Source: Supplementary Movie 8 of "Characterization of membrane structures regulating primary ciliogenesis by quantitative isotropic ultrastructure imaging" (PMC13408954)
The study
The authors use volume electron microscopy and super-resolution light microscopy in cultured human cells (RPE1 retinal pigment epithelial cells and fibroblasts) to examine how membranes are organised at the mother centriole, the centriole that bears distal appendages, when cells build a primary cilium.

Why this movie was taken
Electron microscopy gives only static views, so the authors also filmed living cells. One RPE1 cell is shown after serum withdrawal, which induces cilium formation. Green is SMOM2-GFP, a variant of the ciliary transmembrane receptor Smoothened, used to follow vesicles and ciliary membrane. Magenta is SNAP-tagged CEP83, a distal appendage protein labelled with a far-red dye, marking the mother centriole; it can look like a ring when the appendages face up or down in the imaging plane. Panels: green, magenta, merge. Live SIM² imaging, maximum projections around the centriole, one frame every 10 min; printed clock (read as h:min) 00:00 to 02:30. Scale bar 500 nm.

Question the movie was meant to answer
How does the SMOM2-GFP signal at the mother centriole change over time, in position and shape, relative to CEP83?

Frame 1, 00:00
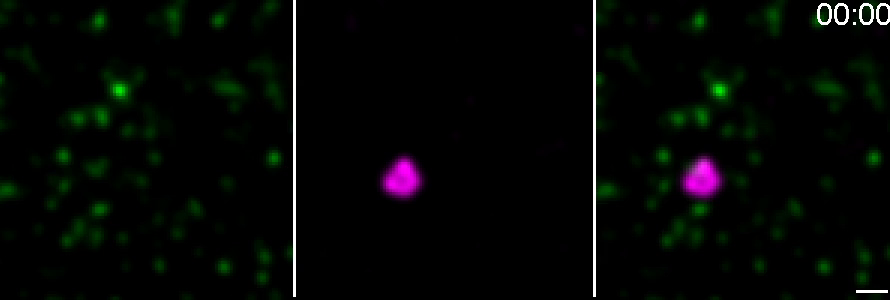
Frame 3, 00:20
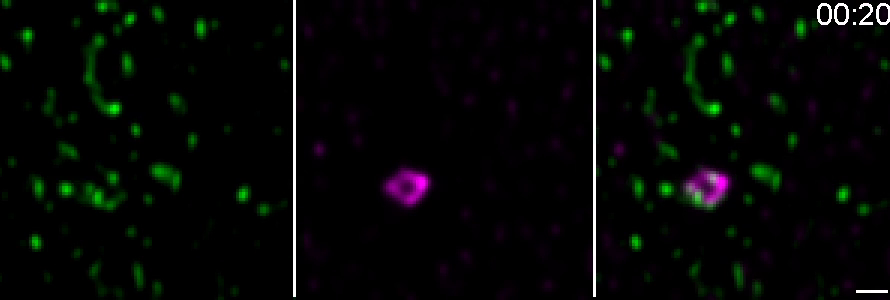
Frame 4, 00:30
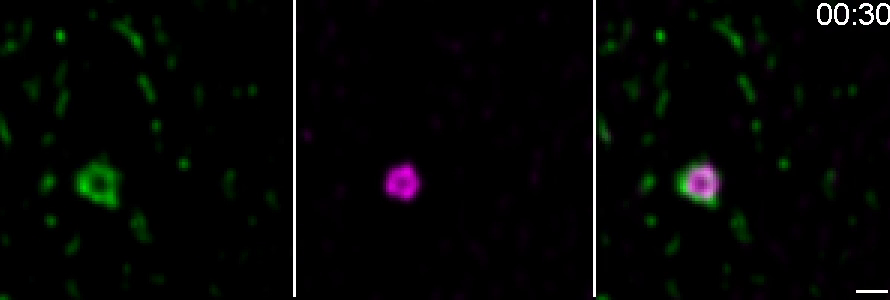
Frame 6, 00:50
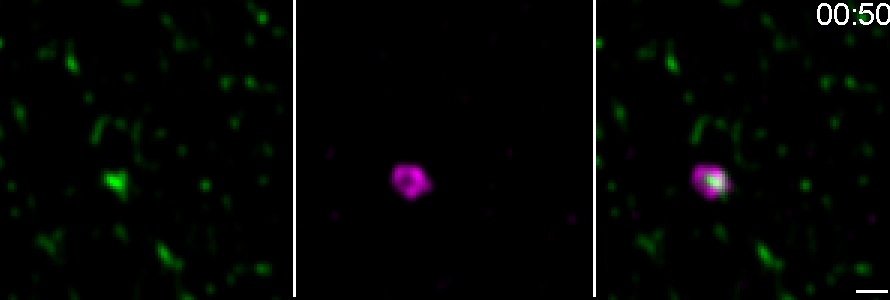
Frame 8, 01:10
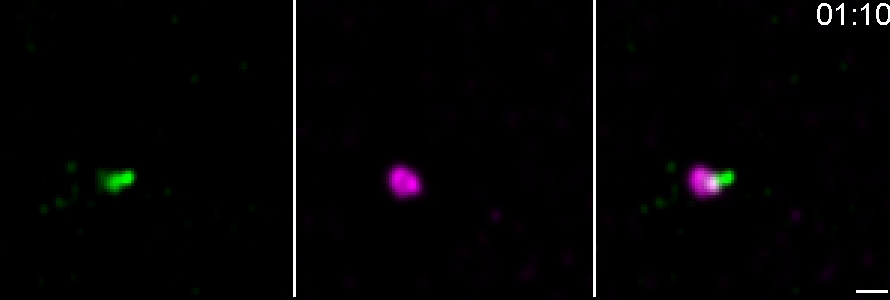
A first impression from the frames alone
An appendage-wide SMOM2 collar gives way to a compact body inside the ring within one ten-minute interval. Seen: at 00:30 SMOM2-GFP forms a nearly closed ring with a dim centre, larger than the CEP83 ring. At 00:40 the ring is gone and one bright spot lies within the CEP83 outline, with SMOM2 over the appendages about half as strong (earlier note) while nearby carriers are not clearly dimmer. Known from the background and notes: electron microscopy of this system shows C-shaped and toroidal vesicles, but static images do not show what a toroid becomes. Inference: the hole of a toroid may close as membrane flows inward to make the ciliary vesicle. Alternatively, most of the collar may leave and a small vesicle remain or arrive. The second reading would mean a toroid can be a transient or abortive state and not always a direct precursor.

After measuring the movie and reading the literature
Membrane ring at centriole replaced by central spot
In one filmed human cell starting to build a cilium, a ring of membrane receptor around the centriole is replaced within ten minutes by a small spot inside it, a change the authors already show and place in their model.

When a cell starts a cilium, membrane vesicles dock on the distal appendages of the mother centriole and reorganise into ciliary membrane. The first reader noticed a closed SMOM2 collar at 00:30 and a compact spot at 00:40. What could not be tested comes first: no three-dimensional signal, faster imaging or EM of this cell is available, so where the collar went is unknown.

The observation holds, in one cell. The collar is the only strong closed ring in frames 1-8 (score 69.5; next best 11.5). It peaks at a radius of 219 nm, outside CEP83 at 156 nm. Ten minutes later a spot of about 200 x 230 nm, wider than typical carriers, lies 72 nm from the CEP83 centroid with about 65% of the local signal. Signal outside CEP83 falls 78%, the band over the appendages barely changes and the core nearly doubles, with carriers equally bright. The note that appendage signal halves is true only of the whole disc. The centriole tilts, but simulated tilted rings keep their full long axis, and the spot stays compact at 00:50 when CEP83 is a ring again.

The spot persists and then elongates into the cilium, so nascent ciliary membrane is most likely; this is inference. Inward flow and departure of the collar both remain open, because maximum projections do not conserve signal and the authors decline to quantify SIM2 intensity. Ring identity is open too. I first thought the ring too large for a toroid, but that rested on one EM example; two other toroids are larger and, with plausible shrinkage and blur, come close to the live size. The authors allow DAVs, a CCV or a toroid.

The transition is in the paper. The text describes consolidation into a central structure and a shift to centring within CEP83, as does the preprint. Fig. 4d shows both frames with outlines and xz views. A reviewer asked why the diameter shrinks and was offered a short cilium. A toroid with a small hole is placed just upstream of the ciliary vesicle, and the model draws toroid to vesicle. Hole closure is also theirs.

One residue remains. In the second live cell the ring at 80 min passes through an open ring and weak scattered signal before a compact body at 110 min. That is 1 of 2 cells, with changing orientation, and both cells reach a compact body. It is a question, not a finding.

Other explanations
(1) The ring is docked vesicles and/or a C-shaped vesicle, not one toroid (about 45%; concerns ring identity, compatible with the best explanation). For: it lies outside CEP83 and is larger than the Fig. 4e toroid (about 370 nm across; 203-219 nm blurred outer radius against 312 measured). Against, found on checking: the second wild-type toroid, Supp. Fig. 7, is about 450-475 nm across by its scale bar and the IFT88-knockout one about 440 nm. A toroid of about 440 nm enlarged 1.2-fold for assumed EM shrinkage gives 281-297 nm outer and 172-187 nm peak radius at 130-160 nm blur, close to 312 and 219. Size therefore does not decide. The authors allow DAVs, CCV or toroid and cannot separate a CCV from two large DAVs.
(2) The collar mostly leaves and a small vesicle stays or arrives (about 25%). For: -78% outside CEP83; weak stage in Supp. Fig. 4. Against: carriers no brighter.
(3) Same ring tilted or out of focus (about 7%). For: CEP83 does tilt (axis ratio 0.97 to 0.75), and tilt raises peak brightness in simulation. Against: simulated tori keep their long axis at every tilt, also when only part of z is projected (175-186 nm rms), while SMOM2 falls from 187 to 129, 106 and 93 nm; at 00:50 CEP83 is a ring again and SMOM2 is still compact.
(4) Display or reconstruction artefact (under 5%): carriers stable, spot persists.

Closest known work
PMC13408954 (opened): same cell, same transition, TCV to CV model. Left as new: only the ring and spot measurements and the question whether rings can be transient. PMC12393539, its preprint (opened, passages): same cell, 'consolidating into a more central elongating cilium structure', ring within 10 minutes. PMC13189621, EXOC6A (opened, passages): live Elyra 7 imaging of vesicles joining and leaving ciliary vesicles; the passages read show no ring-to-spot change. PMC5964178 (opened, passages): CEP83 at appendage root, CEP164 at tip, which fits SMOM2 lying outside CEP83; no vesicle transition. PMC6347608, PACSIN/EHD1 (search abstract only): tubulation at the CV stage.

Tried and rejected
Membrane loss from the 49% drop: rejected as evidence (projection, SIM2). 'Appendage signal halves': not upheld in the band over CEP83 (83.8 to 76.9). Ring too large for a toroid: my own earlier argument, rested on one EM toroid; weakened by two larger ones and the shrinkage and blur models, so dropped as a deciding test. Tilt as sole cause: rejected for two torus sizes and for partial-z projections. Saturation: negligible. Chance ring from puncta: rejected by whole-frame search. Carrier normalisation over all frames: unusable (top-ten brightness 19 to 181), usable only 00:30-00:50. One script failed and was rerun.

